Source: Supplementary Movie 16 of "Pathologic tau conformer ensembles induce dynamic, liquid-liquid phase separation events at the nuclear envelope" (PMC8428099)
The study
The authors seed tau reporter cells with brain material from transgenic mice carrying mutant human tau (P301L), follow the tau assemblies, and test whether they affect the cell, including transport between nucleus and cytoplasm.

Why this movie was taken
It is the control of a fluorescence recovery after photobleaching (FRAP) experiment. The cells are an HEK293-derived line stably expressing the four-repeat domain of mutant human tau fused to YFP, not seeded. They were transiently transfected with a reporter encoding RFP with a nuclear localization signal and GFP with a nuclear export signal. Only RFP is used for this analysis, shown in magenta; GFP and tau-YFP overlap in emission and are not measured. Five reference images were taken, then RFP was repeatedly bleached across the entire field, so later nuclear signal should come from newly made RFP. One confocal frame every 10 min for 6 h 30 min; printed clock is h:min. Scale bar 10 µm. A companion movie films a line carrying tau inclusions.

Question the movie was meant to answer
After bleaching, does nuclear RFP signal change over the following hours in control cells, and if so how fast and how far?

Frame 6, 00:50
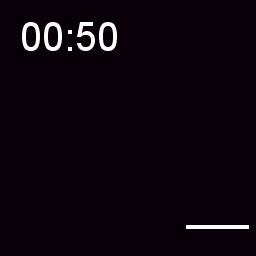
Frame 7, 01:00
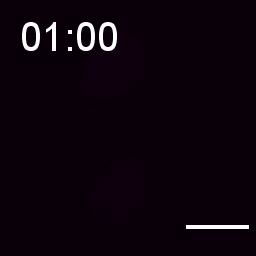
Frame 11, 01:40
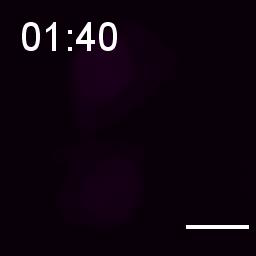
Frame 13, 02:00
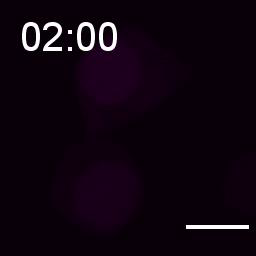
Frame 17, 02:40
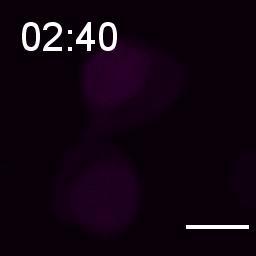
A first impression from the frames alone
Recovery levels off sooner than the observed imaging loss predicts, so RFP supply may be finite or falling. Frames and notes: the nuclei reach half their final level about 85 and 65 min after the bleach, then creep, ending far below reference. A simple constant-supply, first-order-loss curve over this 340 min window would need about 7-10% loss per 10 min frame to reach half that early. The unsaturated reference nuclei lost only about 3-4% per frame, net of any synthesis. Knowledge: fluorescent proteins are usually stable over hours, and maturation half-times of tens of minutes to two hours overlap this time scale. Inference: imaging bleaching alone is probably too weak. Either much of the return is a finite pool of pre-made immature RFP finishing its chromophore, or synthesis declines after the strong illumination, or turnover is fast. If so, the assay reports maturation or stress as much as import.

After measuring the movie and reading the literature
Bleached red protein returns, then levels off
After all the red protein in these cells is bleached, new red signal in both measurable nuclei climbs for two to three hours and then stalls sooner than our rough estimate of imaging loss predicts, but the cause is untested, and the paper's own figure shows these "control" cells as the tau-inclusion line.

When a cell's red reporter is bleached everywhere, later signal should be new fluorescent protein. The tests that would tell falling production from imaging loss (cycloheximide, different imaging intervals, unbleached cells) cannot be run on this file, so the cause stays untested.

The levelling is real in 2 of 2 strong nuclei. They reach half their final level 80 and 70 min after the bleach and hardly rise in the last hour. Nothing saturates after the bleach and the floor is steady.

Is it sooner than imaging loss predicts? Probably, by an uncertain margin. Two unsaturated nuclei, both at the frame edge, lost a net 3.2-3.5% per frame before the bleach; I estimate about 4.8% gross. Fits from the bleach need 6-8.5% (top) and 9-12% (bottom), for every end frame from 18 to 40. Against this, a free start time or brightest-pixel measure lowers the top nucleus to 0.060 or 0.047, and a modest display curve would remove most of its excess. Both nuclei blur, shrink or drift late.

Even if the excess is real, its identity is open. Falling supply beats higher loss in the top nucleus, but the two tie in the bottom one. Nucleus and cytoplasm flatten together without a trend in their ratio, which argues that the levelling concerns total fluorescent protein, not import. A pool of immature protein would not produce it unless synthesis also fell. The paper's phospho-S6 proxy was unchanged in ES1, but not measured in bleached cells.

In the one companion movie, both nuclei slow early, then one declines and the other rises to the end. Both jump 1.25-1.31-fold at frame 13-14, when the focal plane seems to shift; most control curves in Fig. 7d step at that time.

That exposes a labelling problem. By eye, the field described as control in Movie 16 is printed as ES1 in Fig. 7c, and Movie 17's field as Ctrl. Movie 16's cytoplasmic recovery of 12-19% is nearer the paper's ES1 mean (15%) than control (36%), although single control nuclei also reach such low values. The descriptions are probably exchanged, so this may not be a control recording.

The paper plots the plateau without explaining it. False plateaus from image capture and maturation after bleaching are both published. This is a new case of a known kind, modest in interest.

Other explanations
1) Falling supply after the bleach (stress, transient-expression decline, immature pool running out): favoured in 1 of 2 nuclei, tied in the other; one of two Movie 17 nuclei falls, one rises. No synthesis test. 30%.
2) Imaging loss alone at about 4.8%: rejected as the whole story by fixed-loss fits only if that estimate is right; it rests on 2 edge nuclei. If true loss were 7-9%, no extra biology would be needed.
3) Focus, shape, drift: seen late in both nuclei; Movie 17 has an abrupt focus-like change at f13-14. Bottom-cell k is already 0.088-0.095 by f18-20, before most of its shrinkage, so geometry does not explain all of it. Contributor.
4) Fast RFP turnover: would need supply of many % per frame before the bleach; estimated initial supply is about 1-1.5% of reference (inferred, reference saturated). 6%.
5) Non-linear display: exponent 1.5 removes most of the top-cell excess but fits worse; cytoplasmic recovery of 12-19% near the paper's nuclear ES1 mean of 15.0% suggests near-linear, if the swap is right. 7%.
6) Import limitation: against, N:C shows no trend while both compartments flatten. Movie 17's N:C is higher, about 6-7 (different floor and focus), so a cell-line import difference is not excluded.
7) Reversible return of dark RFP: untested.

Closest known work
Nearest: PMC3415426 (opened): bleaching during image capture creates a premature steady state, a false immobile fraction, even a maximum. Same: plateau from imaging loss. Differs: focal-adhesion exchange, not hours of new synthesis. PMC5802385 (opened): yeast fully bleached under cycloheximide; remaining mCherry recovery is maturation of a dark fraction, with a warning for FRAP. Same: the proposed control and caution. Differs: yeast, synthesis blocked, no import assay. PMC8428099 (opened): source; plots the curves. PMC3557157 and PMC7871415 (search results only, not opened). Left as new: only the numbers for these 2+2 nuclei, the joint flattening of nucleus and cytoplasm, and the apparent movie-description swap.

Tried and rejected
A maturation-lag fit barely helped the nuclear means (rms 0.96 to 0.91 top, 0.65 to 0.64 bottom), so no maturation step is resolved. Whole-nucleus sums were noisier because area changes. The right-edge nucleus climbs and flattens near 11 counts but is cut by the frame, so not counted. My first draft said the excess was clear only in the bottom cell; the end-frame sweep shows it in both when fits start at zero, while free-onset and 95th-percentile fits weaken the top cell. Early Movie 16 rates over 7 frames (0.108 and 0.109) have wide errors (0.021, 0.044). Masks at f7-10 include some cytoplasm. Fig. 7d was not digitised and figure files were not on disk, so the movie-figure match is by eye.

